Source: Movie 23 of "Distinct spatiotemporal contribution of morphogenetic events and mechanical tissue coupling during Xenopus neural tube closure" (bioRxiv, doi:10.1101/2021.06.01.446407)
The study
The authors film living Xenopus laevis embryos during neural tube closure, track cells, and disturb either the neural plate or the neighbouring surface ectoderm to test what each tissue contributes.

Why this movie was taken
It tests a one-sided disturbance of the surface ectoderm. A morpholino against integrin beta1 (Itgb1) was injected into one ventral blastomere at the 4-cell stage, to target the surface ectoderm on one side; the other side serves as control. In the matching figure the morpholino was co-injected with histone-GFP, so green nuclei most likely mark the injected cells (right side of the frames). Cyan outlines cells; it is probably a membrane marker, but the caption does not name it. A solid red shape, where present, is an overlay drawn by the authors, not fluorescence. Single panel, whole embryo, 6 min between frames; 38 frames, so about 3.7 h if none is repeated. Methods give confocal imaging with a 10x objective. No clock or scale bar is visible in the frames supplied.

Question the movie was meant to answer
How does neural tube closure proceed on the side next to the Itgb1-morpholino surface ectoderm, compared with the control side?

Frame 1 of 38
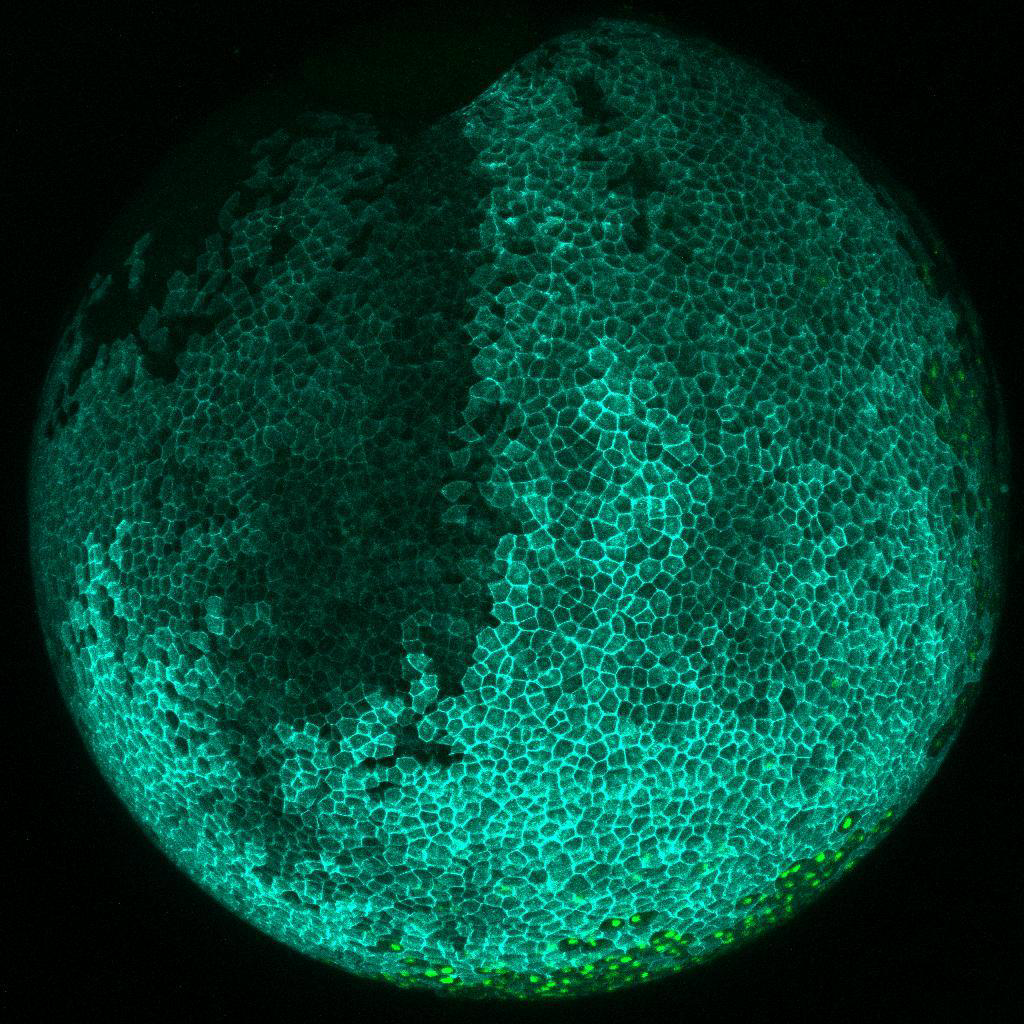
This is an early neurula *Xenopus* embryo whose neural plate is still an open sheet on its dorsal surface, continuous at its borders with surface ectoderm. In normal closure, convergent extension narrows and lengthens the plate, apical constriction helps bend it, and the folds meet at the midline while surface ectoderm follows medially to cover the tube. Because the sheets are joined, ectoderm could either assist this movement or load it as drag.

The experiment probes that coupling on one side. Integrin β1 links deep ectodermal cells to fibronectin, and in earlier *Xenopus* work it supports the matrix assembly and intercalation that thin and spread the ectoderm. Its loss would probably leave the sheet less able to extend.

Here the superficial cells form a continuous polygonal pavement, with no distinct paired folds or closing groove. Histone-GFP nuclei, the likely morphant cells, lie along one flank and around the margin at the end away from the notch, well outside the plate, as expected of a ventral injection. The sharp, roughly midline step in membrane signal probably reflects unequal inheritance of marker by left and right blastomere descendants, so it is no sign of a defect. The notch may be the blastopore end, which would make the opposite end anterior. No left–right difference in closure is evident yet.

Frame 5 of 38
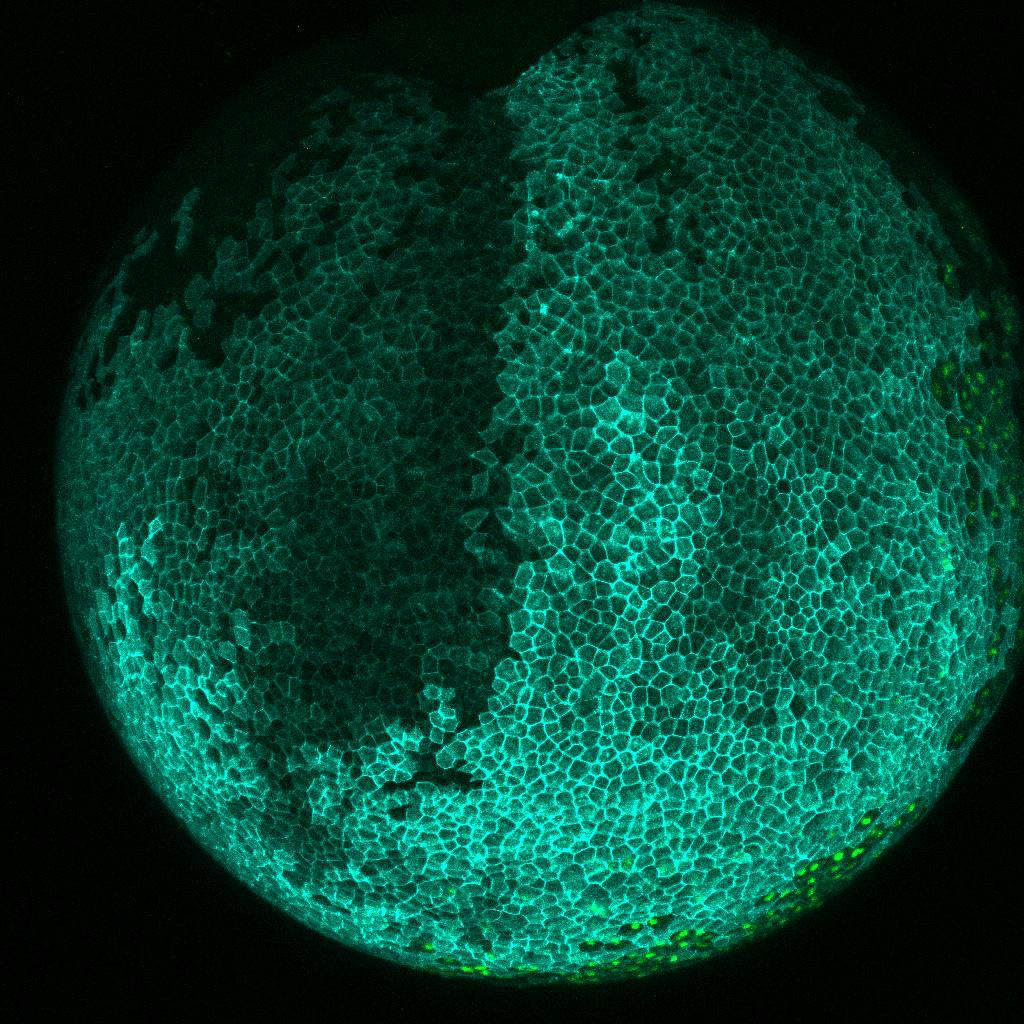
The neural plate is probably undergoing convergent extension rather than closing. Over about 24 minutes, recognisable cell patches at its two ends move apart along the midline by roughly 8–9%, while patches at both plate edges come about 5–9% closer to the midline. The lengthening is graded: along the midline it is about 20% near the notch, roughly 5–10% at mid-length and almost nothing in the broad half, whose cells instead shift together away from the notch. That pattern fits a caudal plate that intercalates and a rostral plate that mainly moves anteriorly, the regional difference the authors report for unperturbed embryos, and supports the notch end being caudal. In *Xenopus*, mediolateral intercalation of deep neural and mesodermal cells drives this kind of lengthening, but those layers are not resolved here. Some of the measured change could come from the embryo tilting on its curved surface.

More histone-GFP nuclei are now visible along the right flank. Part of this is the embryo drifting and probably rolling, although their inner edge also lies slightly nearer the midline. That fits the morphant ectoderm being carried medially with the tissue, but does not show whether it moves under its own force. Paired folds are still not distinct, and neither side clearly leads, so no effect of Itgb1 loss can yet be read.

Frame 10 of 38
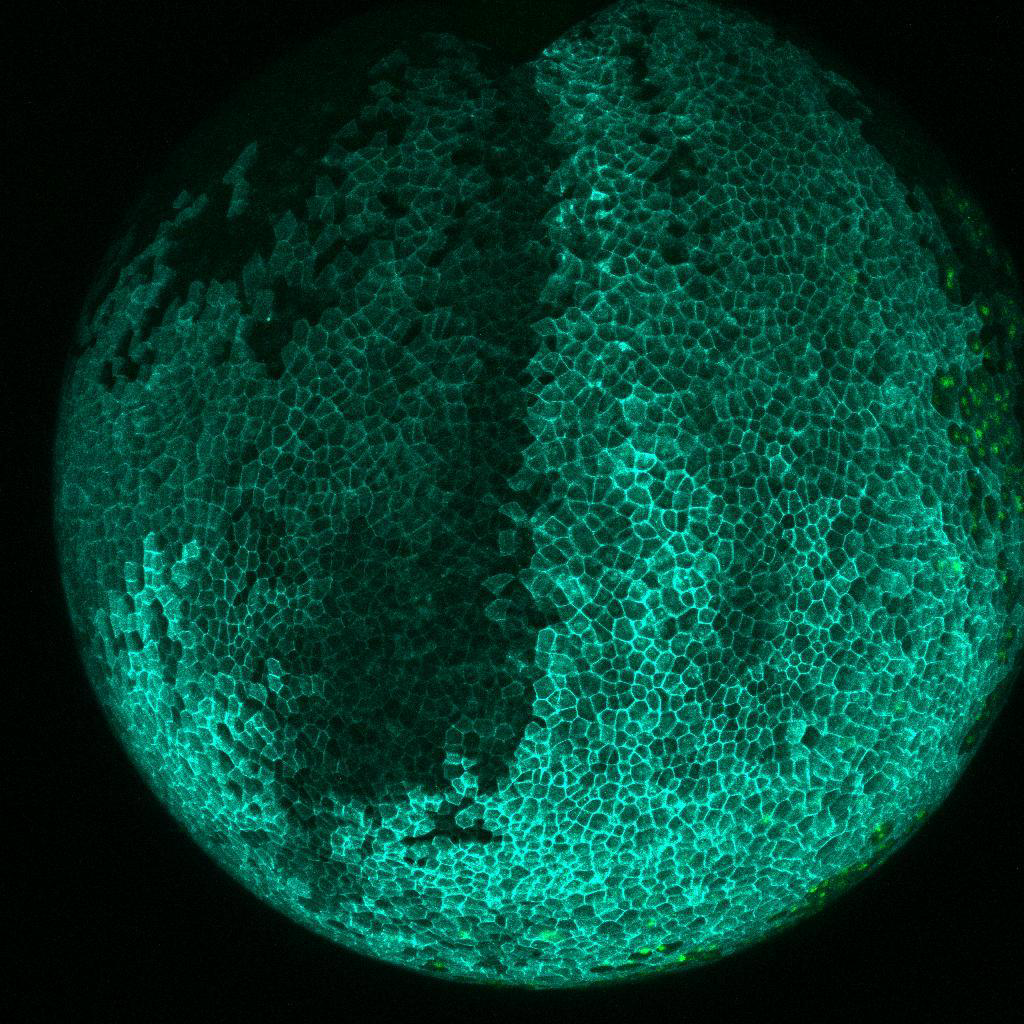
The neural plate is still converging and extending, which strengthens the earlier reading. Over these 30 minutes, landmark cells near the two ends of the midline separate by roughly another 12%, steadily rather than in a burst. In the half nearer the notch, unlabelled cell patches on both sides come closer to the midline boundary, by very roughly a tenth. Toward the other end, widths change little, so narrowing looks graded along the axis, although embryo roll and surface curvature blur these estimates.

Cells with small apices lie in a patch on each side of the broad, non-notch half, and they look more compact now. This may be early apical constriction as the plate edges prepare to bend, but no raised fold is visible.

The morphant nuclei on the flank hold nearly still while the midline shifts toward them, and those at the far margin are passing out of view. Neither reveals active migration. Both sides narrow comparably, so any drag from Itgb1-depleted ectoderm is not yet apparent.

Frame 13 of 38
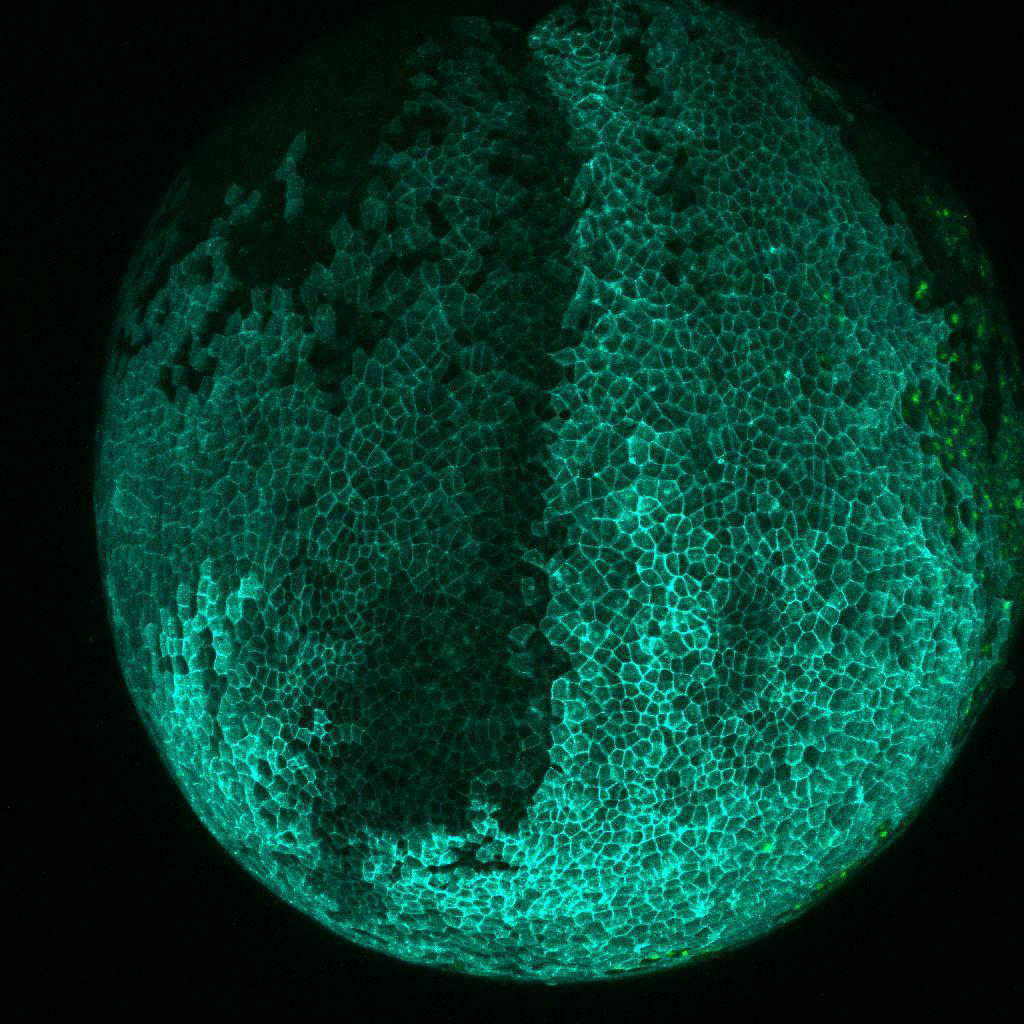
The neural plate is now converging faster on both sides, and apical constriction at its future fold is better supported. The midline lengthens by only about 5%, but over these 18 minutes each half-plate narrows by about 15% nearer the notch and about 11% in the broad half, more than twice the earlier rate per minute. On the control side, a distinctive cell among the small-apex cells shrinks to a brighter, crumpled apex while its neighbours stay compact. That is the expected result of actomyosin contracting the cell surface, although myosin is not labelled here.

Morphant nuclei at the inner border of their territory now shift medially rather than holding still. The two halves keep pace at every level along the axis, and ectoderm farther out on the morphant flank approaches the midline about as fast as ectoderm on the control flank. This matched movement gives no sign yet that Itgb1-depleted ectoderm resists convergence, which is reasonable if the plate is still supplying most of the movement and the sheet has not been stretched far. The folds have not met on either side.

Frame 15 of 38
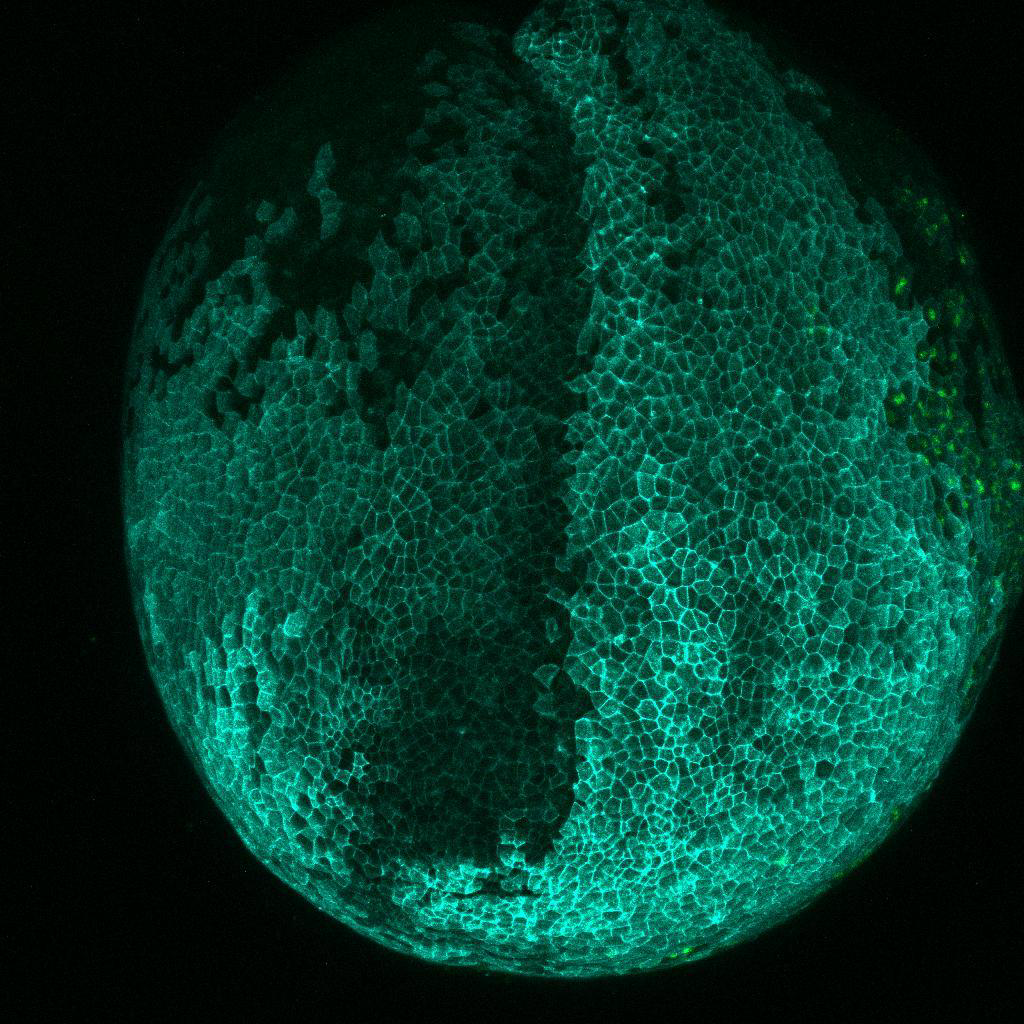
The neural plate keeps converging and extending, and its steady pace over these 12 minutes supports the faster phase noted earlier. Landmark cells near the two ends of the midline separate by another 3–4%, and both half-plates narrow by about 12–14% nearer the notch and 7–11% in the broad half. Nearer the notch, the morphant nuclei move medially while the midline shifts toward them, closing that gap by about a tenth. The Itgb1-depleted ectoderm is therefore being displaced there, but whether it is pulled by the plate or advances itself cannot be told. Work by the same group in *Xenopus* found that this medial movement of ectoderm is passive and driven by the plate (PMC9868421), so pulling is the likelier reading.

The broad half is also balanced: its plate edge gains about equally on the two sides. The morphant flank still gives no evidence of drag, so any effect of Itgb1 loss has not reached the superficial plate.

The crumpled control-side cell stays compact without clearly shrinking further. No fold has met its partner.

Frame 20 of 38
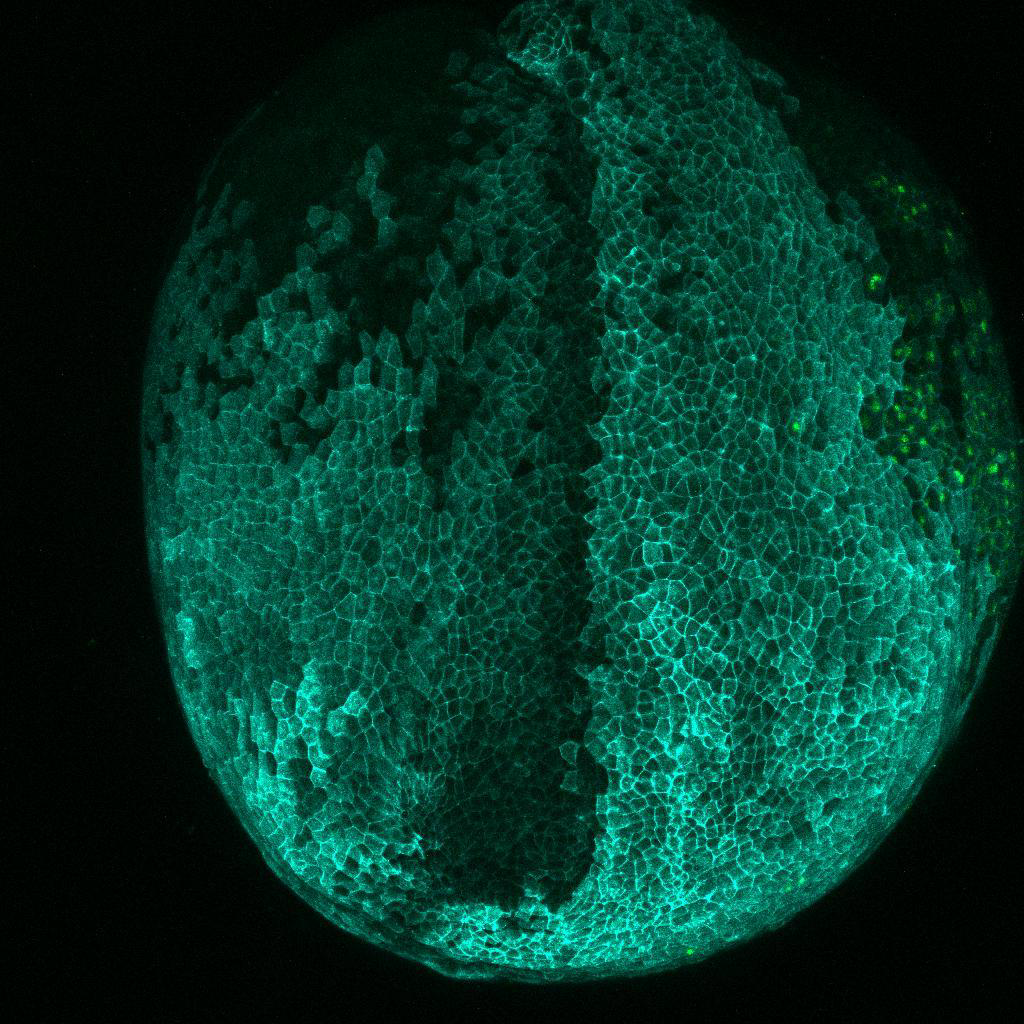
The neural plate is bending more decisively at its control-side border, while its two halves along the axis change shape differently. Toward the notch, the midline lengthens by roughly 12%, consistent with continued convergent extension. In the broad, probably anterior half, the weakly labelled patch of plate shrinks by about a sixth in width and shortens toward its far end. That fits apical constriction reducing cell area, though surface curvature probably exaggerates the shortening.

At the edge of this patch, the small-apex cells become narrow and stretched along the axis, forming a compact strip that suggests a developing fold. In other *Xenopus* embryos, constricting cells likewise stretch their neighbours along the axis at neural hinges (PMC10733383). The crumpled cell in this strip moves about a sixth closer to the midline.

On the morphant side a cluster of bright small-apex cells is present but no equally sharp strip, although uneven membrane labelling limits the comparison. Convergence is still nearly matched: half-plate width falls about 25% on the control side and 20% on the morphant side nearer the notch, and about 17% against 14% in the broad half. The small control lead is within what roll could produce, so drag from Itgb1-depleted ectoderm is not established. The folds remain apart.

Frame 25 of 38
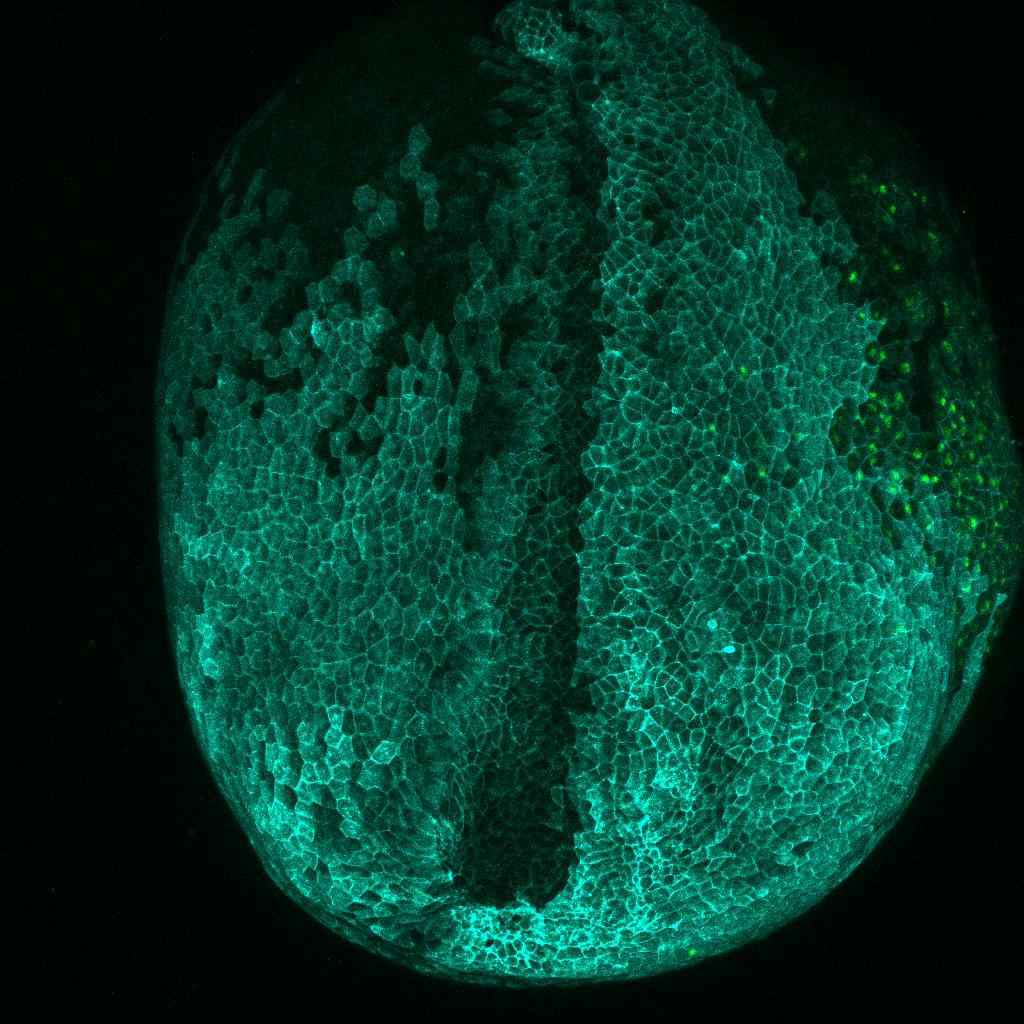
The control side is now folding clearly ahead of the morphant side, along most of the axis. Over these 30 minutes the control half-plate narrows by about 30% nearer the notch and 25% in the broad half, whereas the morphant half narrows by only about 20% and 15%. The crumpled control cell at the plate edge moves steadily inward, and cells around it are drawn into a fan of long, thin shapes. Farther toward the notch, cells gather around a new shallow pit, so bending is probably spreading along the axis through apical constriction.

On the morphant side, strongly outlined small-apex cells move with the midline toward the control side and gain only about 14% on it. Their half therefore shifts more than it narrows. Ectoderm nearer the morphant border gains about 5–10%, while control ectoderm at similar levels gains 10–20%. This is the first consistent sign of drag from Itgb1-depleted ectoderm: it appears as bending starts, when the sheet must be pulled furthest. Earlier convergence was nearly matched, so a general failure of the plate is less likely. The morphant flank also begins to bulge and crease.

Two small, rounded, membrane-bright bodies appear on the morphant side; they could be constricting, dividing or extruding cells. The folds remain apart.

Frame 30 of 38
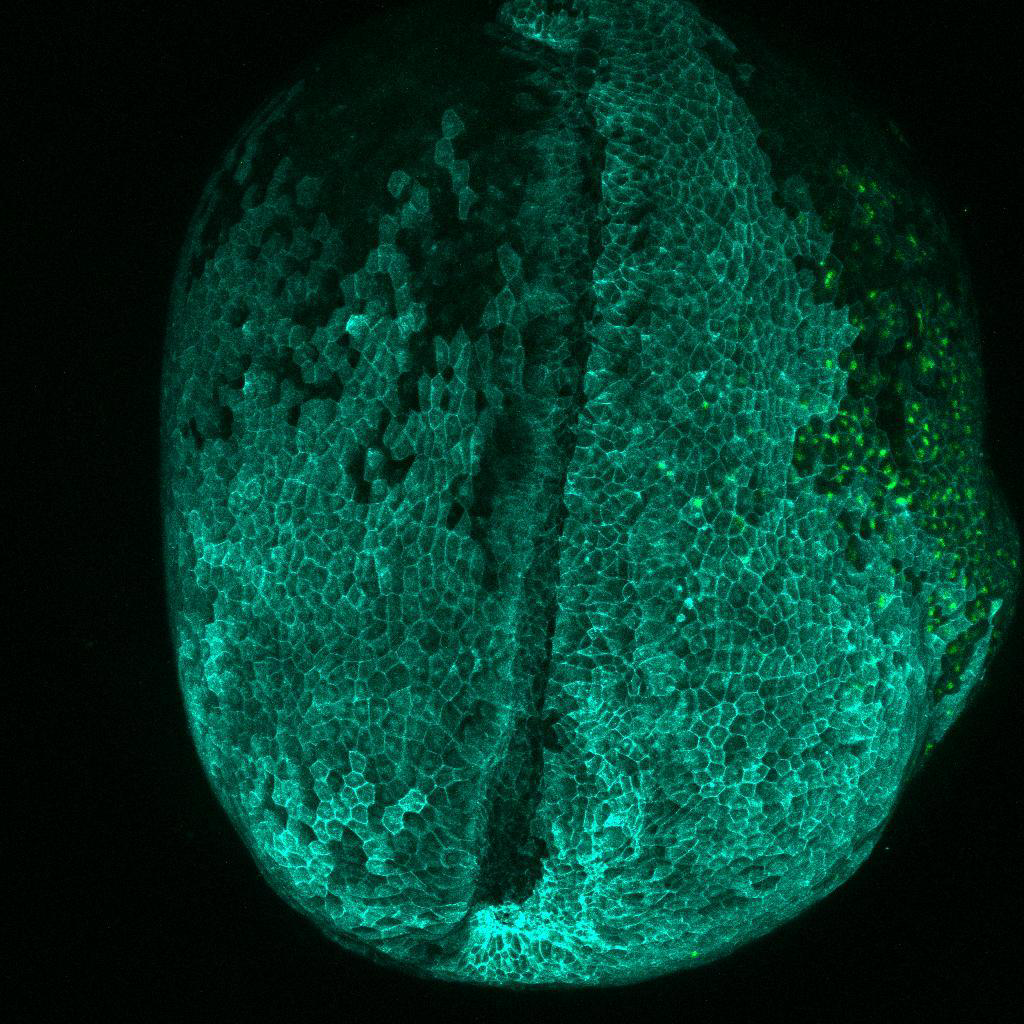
The control-side fold is now sealing off a groove, while the morphant side has begun the same bending later and less sharply. In the broad half, the control fold edge has sharpened from a fan of stretched cells into a long continuous crease extending toward the notch. The control half-plate between this crease and the midline narrows by about 40% in 30 minutes, against about 20% for the morphant half.

On the morphant side, cells now converge on a shallow dimple, their neighbours radiating from it, and cells beside the midline lie stretched across the axis. The compact cells there approach the midline by roughly a sixth. This suggests that apical constriction is delayed or opposed rather than absent.

Nearer the notch, a control landmark gains about 20%, the border of the morphant region 0–8%. The two flanks move toward each other, which argues against simple rolling and strengthens the case for drag from Itgb1-depleted ectoderm. The bulge and crease of the morphant flank persist, perhaps because the sheet cannot thin and spread. Small rounded bodies still dot this side, but they come and go: one has lasted about 24 minutes and others only one or two frames. Cells being squeezed out or briefly constricting would fit this turnover, which the movie cannot resolve. The folds remain apart.

